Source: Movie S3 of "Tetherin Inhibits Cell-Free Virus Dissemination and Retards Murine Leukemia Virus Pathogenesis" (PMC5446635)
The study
The authors ask how tetherin, an antiviral membrane protein known to hold budding enveloped virions at the cell surface, affects virus spread between cells, using live imaging of cell monolayers and, separately, transgenic mice.

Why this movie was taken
NIH 3T3 mouse fibroblast monolayers were infected at low multiplicity with replication-competent Moloney murine leukemia virus carrying GFP (MLV-GFP). Green reports infected cells expressing viral genes; uninfected cells are not labelled. A single GFP-positive cell was centred in each field, with recording begun about 12 h after infection. Four panels: upper left, unmodified cells in liquid medium; upper right, unmodified cells under an agar overlay, which blocks virion diffusion through the medium; lower left, cells stably expressing mouse tetherin; lower right, cells expressing human tetherin. Images were reportedly taken every 15 min for 3 days; the file has 145 frames, so the interval between frames is unsure. No clock or scale bar is visible.

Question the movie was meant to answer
How does infection spread from one infected cell through the monolayer, and do an agar overlay or tetherin change the pattern or rate?

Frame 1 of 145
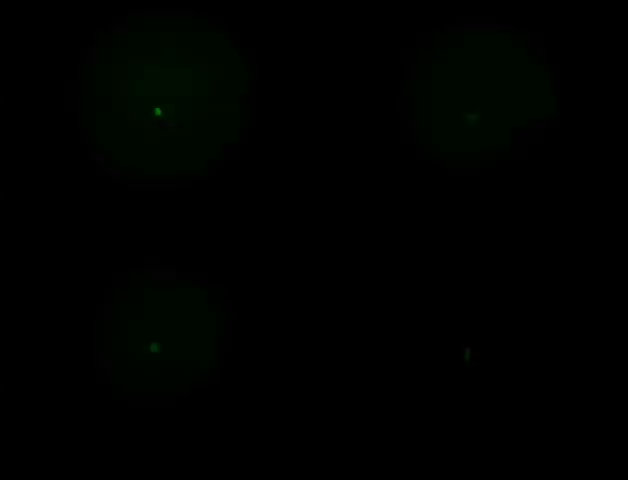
Each panel holds a confluent monolayer of NIH 3T3 fibroblasts, almost all uninfected and therefore dark, around one founder cell expressing GFP from MLV. MLV enters through its envelope protein's receptor, mCAT-1, reverse-transcribes its RNA, and must wait for mitosis to reach the chromosomes and integrate. The provirus then drives Gag, Env and GFP, and virions bud from the plasma membrane, generally without killing the cell. A newly lit cell therefore reports an infection that happened many hours earlier.

New virions can drift through the medium or pass directly to touching neighbours. Agar should block the first route. Tetherin, anchored in both the cell membrane and the virion envelope, holds budded particles at the surface; this could stop spread, or leave transfer at cell contacts largely intact. Scattered new infections would point to diffusion, a compact expanding cluster to local transfer.

At present all four conditions show only a founder: one small GFP spot each, brightest in unmodified cells in liquid medium and faintest under agar. These differences probably reflect how recently each provirus became active, or where it integrated, rather than treatment. The broad dim haze around three founders is background, not infected neighbours. No spread is visible yet.

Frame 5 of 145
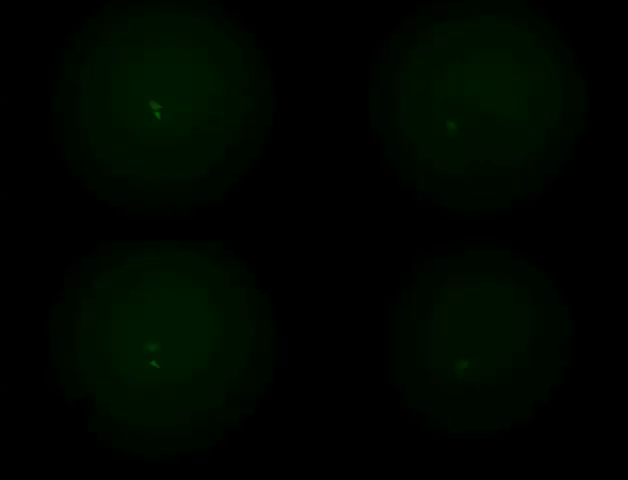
The mouse-tetherin founder most likely divides in this interval. Its GFP first condenses into a compact, bright body, as when a fibroblast rounds up for mitosis, then pulls out into two touching bodies that now lie apart. In liquid medium, the unmodified founder does much the same: it stays small, bright and nearly circular for about three frames, then resolves into two adjoining, spindle-like bodies of roughly twice its combined area, probably daughters re-spreading after division.

Each daughter would inherit the provirus and cytoplasmic GFP, so both would glow at once. A neighbour infected from the founder would need entry, reverse transcription, its own mitosis and new expression, too slow for these few frames, although a neighbour infected before recording could be lighting up now. Division thus adds infected cells without any virus transfer, a contribution to remember when local clusters appear.

The agar and human-tetherin founders remain single, shifting slightly, so nothing yet separates the treatments. The haze brightens in all four fields as background, not as spreading infection.

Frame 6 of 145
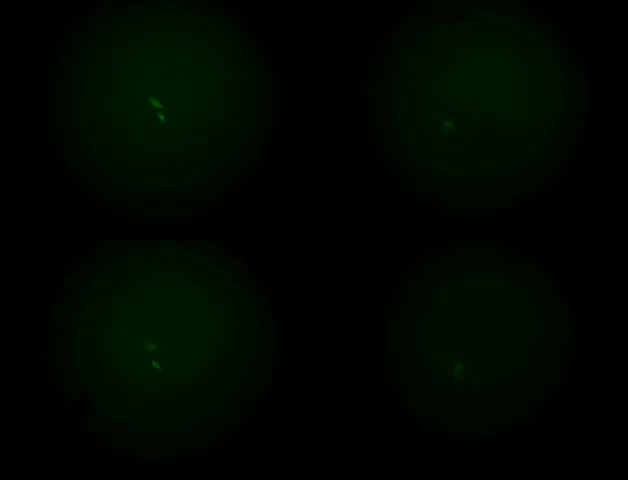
The two GFP-positive cells in liquid medium are settling back into the fibroblast monolayer. Each now has a tapered, spindle-like outline with a clearer gap between them, as expected if daughters are re-attaching and rebuilding their actin and adhesions after mitosis. The founder's small, round, bright stage just before the pair appeared supports that reading, although a cell infected separately before recording and lying against the founder could still look similar.

The mouse-tetherin pair stays apart, one cell slender and the other dimmer and more diffuse, perhaps because it is flatter or out of focus. The agar and human-tetherin founders remain single and faint, with only slight changes in outline.

No additional cell has switched on GFP in any condition. One frame, probably 15 to 30 minutes, is far shorter than an MLV replication cycle, so this says nothing yet about whether agar or tetherin restricts transfer. Virions may already be budding, but GFP cannot show them.

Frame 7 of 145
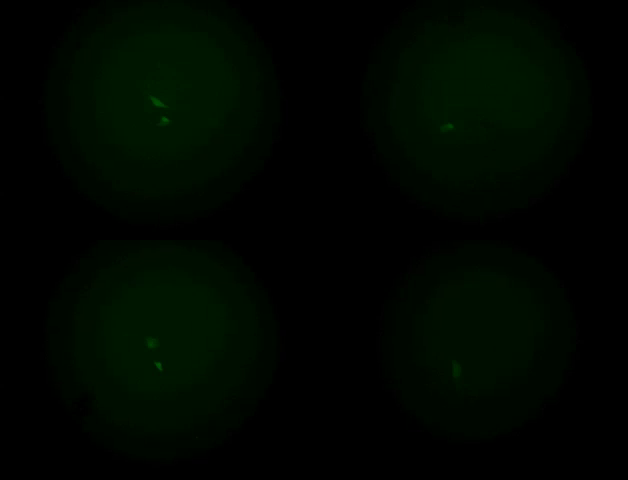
The infected fibroblasts are still moving and reshaping within the monolayer, consistent with MLV leaving its host cells viable. In liquid medium, the two GFP-positive cells draw further apart: one stretches into a longer spindle with pointed ends, while the other loses its taper and spreads a faint skirt to one side, probably a thin, actin-driven lamellipodium. If they are sisters, this is ordinary post-mitotic migration, and it shows how infected cells can disperse a little without any virus transfer.

Under agar, the founder becomes more compact and its GFP brighter. Rising viral expression could contribute, but over a single frame a thicker, contracted cell or a focus change is more likely. The human-tetherin founder lengthens slightly, and the mouse-tetherin pair remains separate, its dimmer member a little clearer.

The number of GFP-positive cells is unchanged in every condition, so neither agar nor tetherin has yet been tested.

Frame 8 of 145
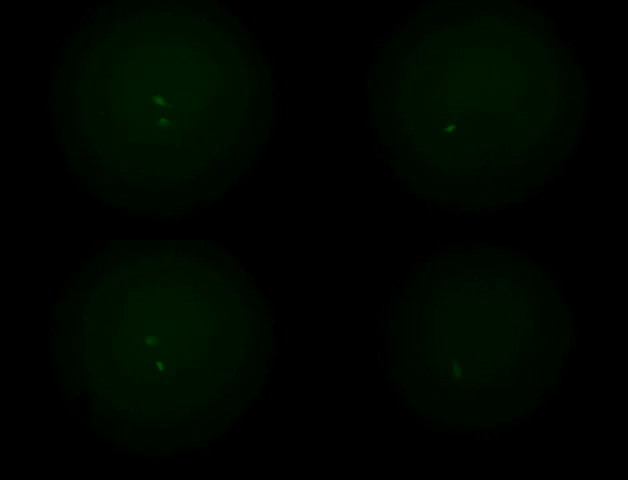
The two infected fibroblasts in liquid medium keep reshaping without clearly travelling. The upper cell gathers its GFP into a broader body at one end and leaves a thin tail pointing past its partner, as a fibroblast does when one end spreads and the other narrows. The lower cell's faint skirt, on one flank a frame ago, now lies mostly on the opposite flank. That suggests short-lived protrusions being extended and withdrawn, so my earlier reading of directed migration was too strong. Some of the softer outline could be focus.

Under agar, the founder remains single and looks compact. It may be contracting, or beginning to round up for mitosis, but no division is visible. The mouse-tetherin pair and the human-tetherin founder hold their positions with little change.

No neighbour has switched on GFP in any condition, which is expected so early, so the treatments still cannot be compared.

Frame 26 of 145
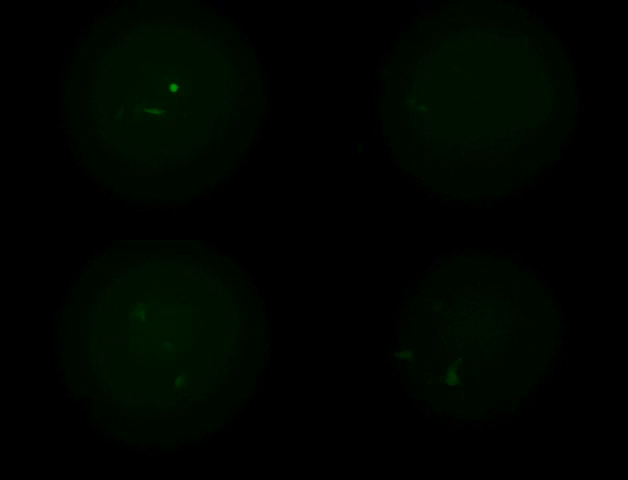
Newly infected cells are probably now switching on GFP in all four conditions, while older infected cells keep dividing. Under agar, the founder's compaction did precede division: two similarly bright cells soon replaced it, and one has since crawled well away, so agar does not stop infected cells from dispersing. In liquid medium, the upper cell has just rounded into a compact bright sphere, probably entering mitosis.

Other cells begin dim, unlike daughters inheriting GFP. Two lie beside the lower cell in liquid medium, one beside the remaining agar daughter and one between the mouse-tetherin pair. Around the human-tetherin founder, several appear, including a distant one that brightens as its provirus is expressed.

With roughly 18 to 25 hours elapsed since infection, short-range transfer is plausible, and human tetherin evidently doesn't prevent new GFP-positive cells appearing. However, late expression from the original inoculum remains possible, especially for distant cells, and the numbers are too small to compare rates.

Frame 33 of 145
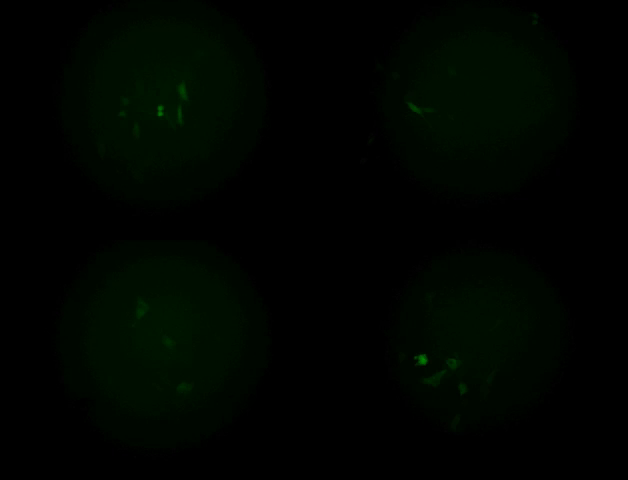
Division and probable new infection are now enlarging the clusters together. In liquid medium, the rounded cell re-spreads and resolves into two bright, adjoining cells, confirming the mitosis suspected earlier. The lower founder-lineage cell and a newer infected neighbour then each contract and become close pairs, so recently infected cells are dividing too. If the two founder-lineage cells are sisters, they divided about 22 and 28 frames after their own birth. That would be 5.5 to 7 h at 15 min per frame, implausibly short for a fibroblast cycle, so frames are more likely about 30 min apart (11 to 14 h). Dimmer cells also light up nearby, more likely new proviruses starting expression than daughters sharing inherited GFP.

Under agar, the outlying infected cell becomes two about 22 frames after it arose, a newly lit cell on the near side also splits into a dim pair, and a far-edge cell that brightened gradually ends as a pair. That distant cell could reflect late expression from the inoculum or migration into view; it doesn't show virions crossing agar.

Around the human-tetherin founder, bright cells separate while several dim neighbours brighten, making a growing local group consistent with contact transfer. Mouse-tetherin cells change least: the middle cell brightens and only faint new signals appear. One founder with few divisions is weak evidence of restriction.

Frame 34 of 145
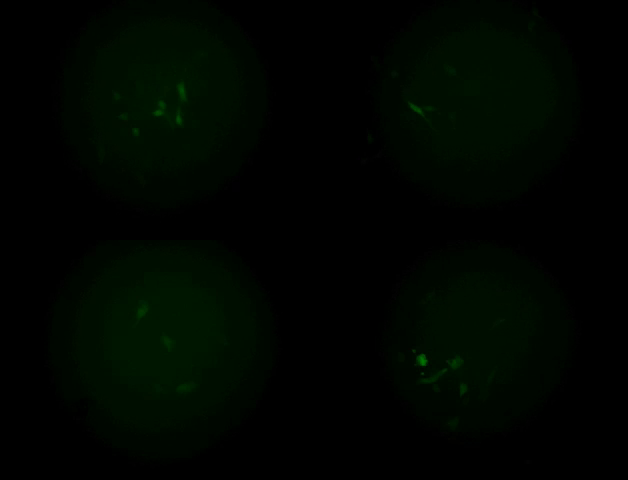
Recently divided infected cells are now flattening back into the monolayer. In liquid medium, the tight central pair changes from two small beads into larger, irregular adjoining cells, and the pair to its side moves apart. This supports reading both as post-mitotic daughters, which rebuild adhesions and protrusions within one interval. A lower infected cell becomes more compact and may be rounding for its own division. Under agar, the far-edge pair likewise separates and dims as its cells flatten.

Beside human tetherin, an infected fibroblast stretches from a wedge into a long, curved cell whose tip reaches an already GFP-positive neighbour. Such contacts could pass virions, but no transfer is visible. The brightest cell there is lumpy, with small bright fragments around it; it may be blebbing or dying, though the cause is unclear.

The three main mouse-tetherin cells only change outline. No convincing new infection appears in any condition, so the comparison of spread is unchanged.

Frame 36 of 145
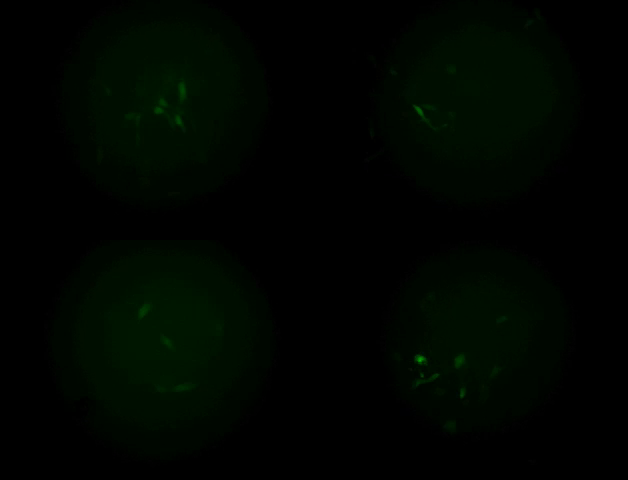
Infected fibroblasts keep making and breaking contacts while a few dim proviral signals strengthen. In the mouse-tetherin field, a faint patch beside the lower cell grows clearer and now almost meets it end to end. The patch was already present, so it is probably a neighbour increasing its GFP expression, consistent with local transfer, although flattening or focus could contribute. Another very faint signal lies farther off and is still uncertain.

In liquid medium, the compact lower cell draws out along one axis into two weak maxima joined by a thin strand, one close to its neighbour and one farther out. The upper founder-lineage cell also re-spread as an elongated body before its daughters separated, so the compact stage was probably mitosis, though a single stretched, tailed cell remains possible at this brightness. Under agar, a founder-lineage cell shows a longer, curved process reaching toward a dim cell, a possible route for contact transfer.

Beside human tetherin, the long cell withdraws from its neighbour, showing how brief such contacts can be. The lumpy bright cell becomes more compact but keeps nearby fragments, so blebbing or death remains possible. Two dim outlying cells become clearer, perhaps partly by contracting.

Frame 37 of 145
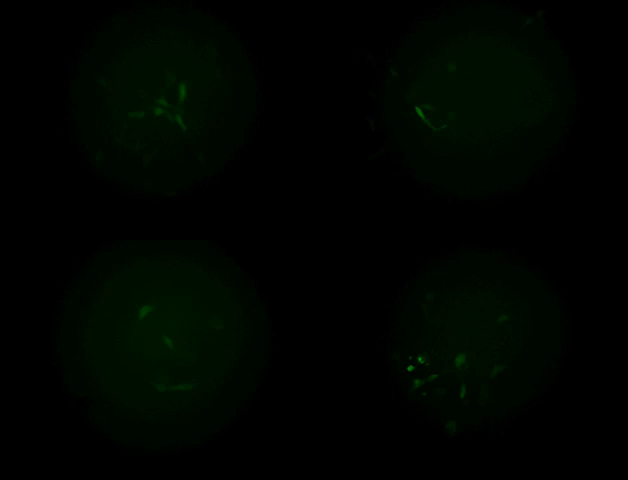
The lumpy infected cell beside human tetherin has now broken apart, most likely by apoptosis. Its single bright body gives way within one interval to a loose scatter of small, rounded GFP-filled pieces, as when actomyosin contraction and blebbing divide a dying cell into membrane-bound apoptotic bodies. The pieces keep their GFP, so at least these have not lysed. MLV usually spares its host, and this is one cell, so the cause could be infection, light stress or chance; it can't be attributed to tetherin. The fragments are debris and should not be counted as new infections.

In the mouse-tetherin field, the faint neighbour now meets the lower cell end to end, and the distant signal I called uncertain looks more like a separate infected cell, too far for contact with the visible cluster. In liquid medium, the central cells lengthen and touch, and very faint cells lie around them, possibly early GFP expression, though detectability varies between frames. Under agar, little changes.

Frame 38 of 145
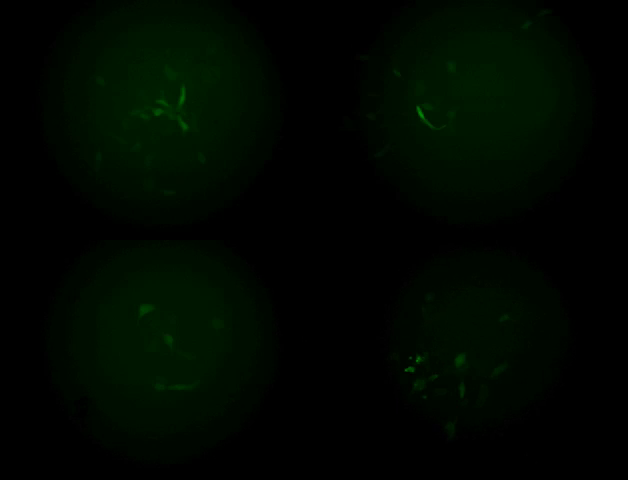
Infection in liquid medium now looks more scattered than a single compact cluster. The very faint cells I was unsure of last time are still in the same places, several cell lengths out and on several sides of the central group, so they are probably real fibroblasts beginning proviral expression. Their greater clarity is partly a brighter exposure: the background haze roughly doubles in three of the four fields in this one frame and the established liquid-medium cells gain too, so it is not a burst of GFP. Virions drifting through the medium could produce this pattern, but late expression from the inoculum could too, and dim outlying cells also persist under agar.

The central infected fibroblasts keep remodelling: the cell beside the cluster lengthens toward it and may be two overlapping cells.

Beside human tetherin, the dead cell's fragments draw into a few clumps but keep their GFP, so they have neither lysed nor been cleared. The mouse-tetherin neighbours stay end to end and the distant cell persists, supporting it as a separate infected cell. No division or clear new infection appears.

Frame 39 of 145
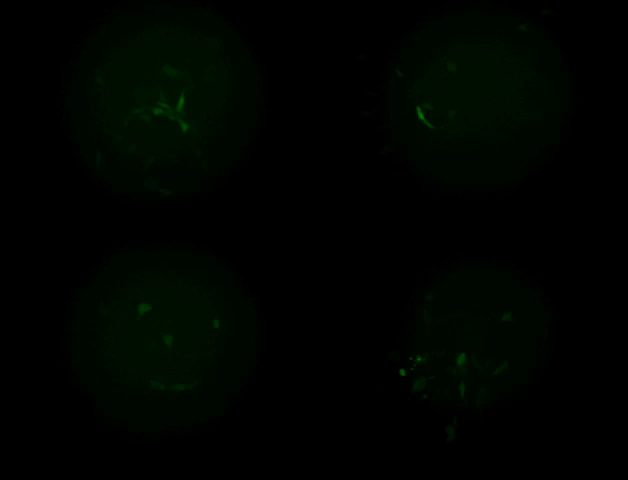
The distant infected cell in the mouse-tetherin field contracts from a broad, faint patch into a small, well-defined body, probably by rounding up for mitosis or by detaching. Because this concentrates its existing GFP, its sharper signal need not mean stronger viral expression. The change supports its identity as a real, separate cell. The end-to-end neighbours now form a thinner, more continuous band, but close contact alone doesn't show virus passing between them.

In liquid medium, the central fibroblasts remain joined in a branching chain. A dim cell near the lower edge stands out where it meets the tail of an infected neighbour. Its own signal is no stronger than one frame ago; the drop in background haze simply reveals it, so it is a persisting, weakly expressing cell rather than one that has just switched on.

Beside human tetherin, one clump of the dead cell's debris becomes a compact, GFP-retaining body while the others stay as small beads, consistent with persisting apoptotic bodies. The agar cells change little, and the treatment comparison is unchanged.

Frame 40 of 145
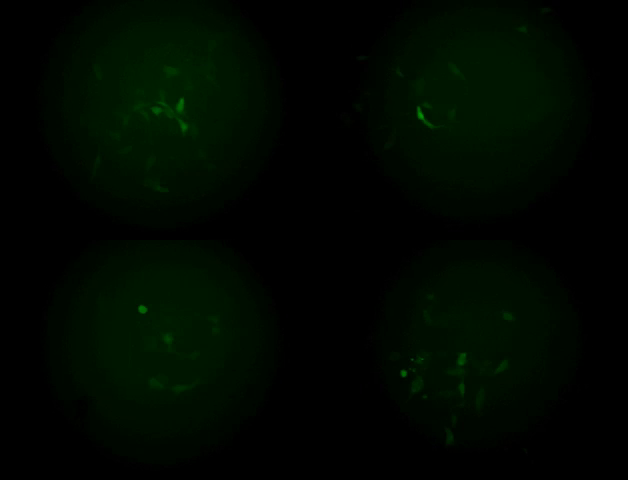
Infected mouse-tetherin fibroblasts are cycling. The distant cell that contracted last frame is replaced at the same spot by two dim, adjoining bodies, so its rounding was most likely mitosis, not the detachment I left open. The daughters share its GFP and are flattening, which explains why each looks fainter. Meanwhile, the upper founder-lineage cell pulls in from an irregular, spread shape to a small, bright sphere, probably because it is entering mitosis; early death can look similar until it splits. Its brightness reflects concentrated GFP, not a surge in expression.

The end-to-end neighbours now read as two cells again, one broadening and the other tapered. A faint elongated cell beside the middle cell shows again; it was already there two and three frames ago and was lost only in the dimmer last frame. It is therefore a persisting, weakly expressing cell, perhaps in early proviral expression, and not a new one. Contact transfer could explain it.

Under agar, one outlying cell stretches out from a compact shape. The liquid-medium chain persists, and the apoptotic bodies beside human tetherin still retain GFP.

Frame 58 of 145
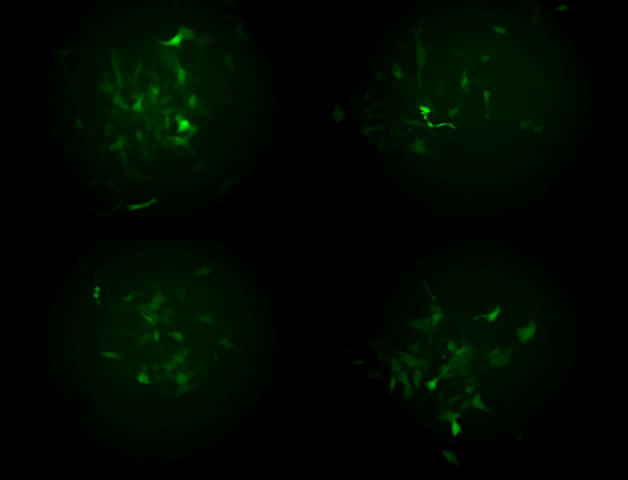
A wave of new infection is probably now lighting up in all four monolayers. The area of strong GFP rises about five- to tenfold in 18 frames, some 9 hours if frames are 30 minutes apart, with many cells emerging dim and then strengthening. Division contributes, but NIH 3T3 cells typically need most of a day to double, so together with brightening it is unlikely to explain the whole rise. New cells mostly fill in among and around older ones, favouring short-range transfer, although liquid medium also has outliers.

Mouse-tetherin cells now form a dispersed cluster whose proportional rise is at least as large as in the other fields, weakening my earlier hint of restriction. Their bright sphere did split, confirming mitosis, and a peripheral cell is now two beads with thin trailing fibres, probably dividing. Human-tetherin cells form a large, dense group, so neither tetherin blocks spread here. Agar infection looks sparser and lopsided, but one founder cannot establish a slower rate.

Under agar, two infected cells each split into pairs about four frames before the end of this interval. A bright founder-lineage cell rounds up at the same time, stays spherical for about three frames, then becomes lumpy: division or early death. The human-tetherin debris is no longer evident, perhaps engulfed or detached.

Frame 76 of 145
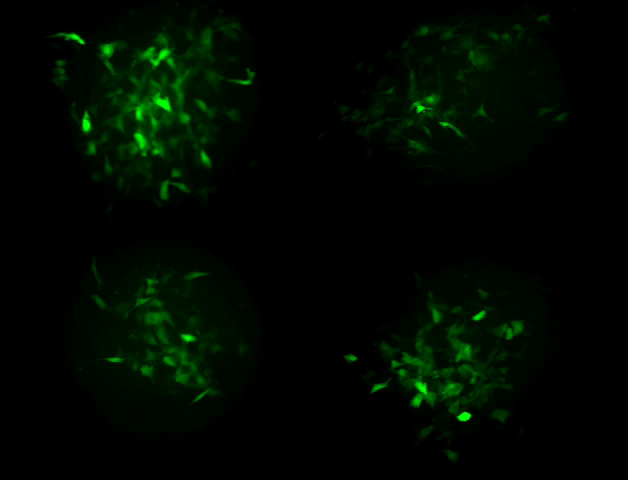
Infection keeps growing as more producer cells supply virus, with liquid medium ahead. There, the area of strong GFP roughly triples, against a two- to two-and-a-half-fold rise elsewhere, as GFP-positive fibroblasts fill most gaps in the central group, extend outward and brighten, probably as new proviruses reach fuller expression. More area is added per frame than before, but the proportional rise has already slowed in every field. In other MLV cultures, Env in infected cells blocks mCAT-1 and resists reinfection, so remaining uninfected cells would increasingly be the productive targets.

Under agar, many dim cells gradually light up along the far side from the central lineage, leaving a sparse region. They may seed from the earlier distant infected pair, so they needn't mean virions crossed the gap. The lumpy central cell passes through a beaded stage, but a bright, spread cell now lies there, making death less certain.

The mouse-tetherin cluster is smaller but grows in proportion about as fast as the agar and human-tetherin groups, so its size reflects a later start more than a slower rate. Its two-bead cell separated into two spindle-shaped cells, confirming division. Human-tetherin cells become denser and brighter, mainly within the existing group, consistent with local transfer.

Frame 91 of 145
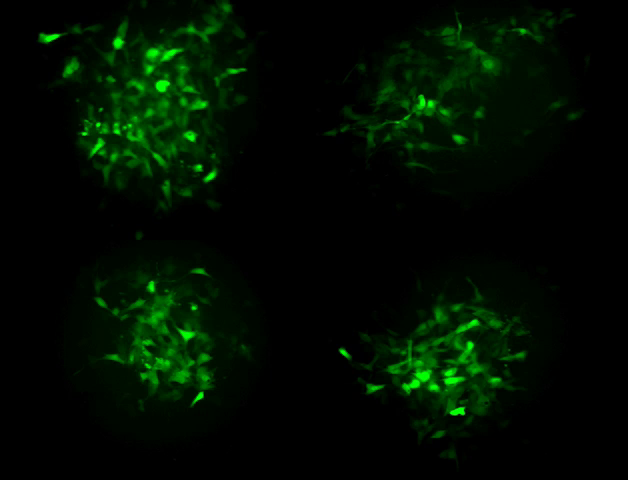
Infection is consolidating in all four monolayers, but some heavily expressing fibroblasts are now dying. In liquid medium, a bright cell at the cluster's edge becomes a broad body, its outline merging with a neighbour's, then breaks into GFP-filled beads within about three frames. That speed and the persistent beads suggest apoptosis; overlap or Env-driven fusion could explain the broad stage. More fragments gather at the opposite lower edge, a bright cell at the human-tetherin margin likewise gives way to a scatter of beads, and a few bright specks appear in the mouse-tetherin cluster. Death is therefore not peculiar to one treatment. Infection, crowding or light stress could contribute, and the beads shouldn't be counted as infections.

Under agar, dim cells brighten between the central lineage and the far group, filling part of the formerly sparse region while one flank stays mostly dark. Here the area of strong GFP grows about two and a half times, the largest proportional rise of the four, which suits local transfer from both groups without virions crossing a gap. Mouse-tetherin infection nearly doubles by filling in among existing infected cells with little outward growth. Human-tetherin cells brighten and elongate within a dense group. Local spread thus continues under agar and despite either tetherin.

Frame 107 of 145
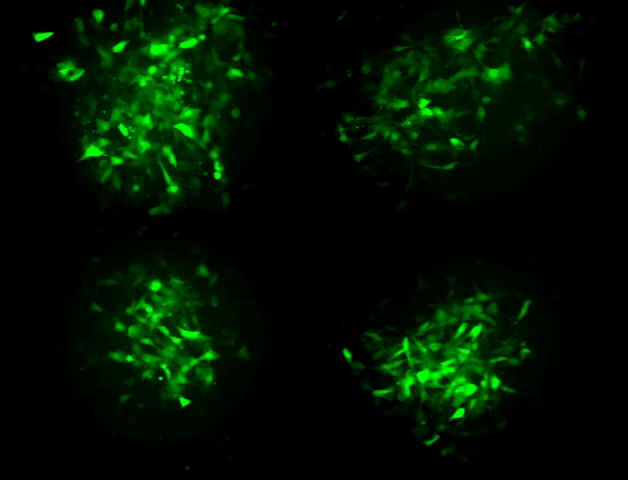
Cell death, division and continued infection now run side by side. In liquid medium, a bright, rounded fibroblast near the cluster centre stays compact for roughly eight frames, then becomes irregular and breaks into GFP-filled beads. Rounding that long suggests a stalled mitosis or a detaching cell that ended in apoptosis. Another cell at the lower edge rounds and ends as two stacked bodies, perhaps dividing, though fragments beside it keep death possible. The older debris thins out, probably engulfed or washed away. An outlying cell opens a dark central gap, which could be a large vacuole or GFP-positive cells curling around an unlabelled one.

Under agar, a long, bright cell process beside the central lineage beads and breaks up over several frames, so infected cells degenerate here too, while a nearby cell rounds and becomes two bodies in the next frame, probably by mitosis. Dim cells strengthen within and between the two groups, and a few now show on the formerly dark flank. Agar still has the largest proportional rise in strong GFP, extending gradual, probably local spread.

Human-tetherin cells brighten and pack more densely with little outward advance. In the mouse-tetherin cluster, bright beads gather near the lower side, probably from a dying cell, and largely clear by the end. Both tetherin clusters remain compact, as local transfer predicts, but the dense agar pattern makes founder history hard to separate from treatment.

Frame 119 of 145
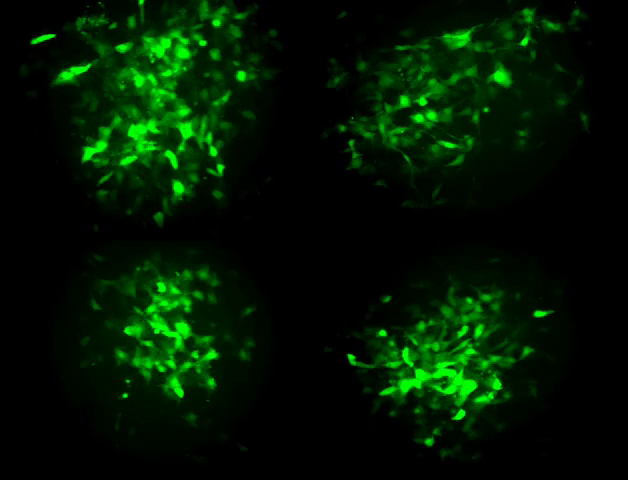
Infected fibroblasts in liquid medium are still dividing, dying and raising GFP expression together. The two stacked bodies at the cluster's lower edge separate into spreading cells, so that event was probably mitosis rather than death. The outlying cell's central gap closes as it stretches into a spindle, so it probably survived, though this doesn't tell a vacuole from an encircled cell. Near the upper edge, a bright, rounded cell breaks into beads within about three frames and then into finer fragments, probably apoptosis, while the central debris fades among brightening cells.

Under agar, two bright central cells become four compact bodies, probably by division although neighbours brightening could contribute, and the area of strong GFP rises by about a third, more than in the other fields. The sparse flank remains only lightly infected. Mouse-tetherin cells brighten, partly with the background, while the cluster scarcely widens; two bright beads outside it are probably debris. In the human-tetherin field, GFP intensifies where neighbouring cells form broad, joined patches; overlap or Env-driven fusion could explain this. One cell at the edge crawls outward, dispersing infection without virus transfer. Both tetherin clusters stay compact, still favouring local spread.

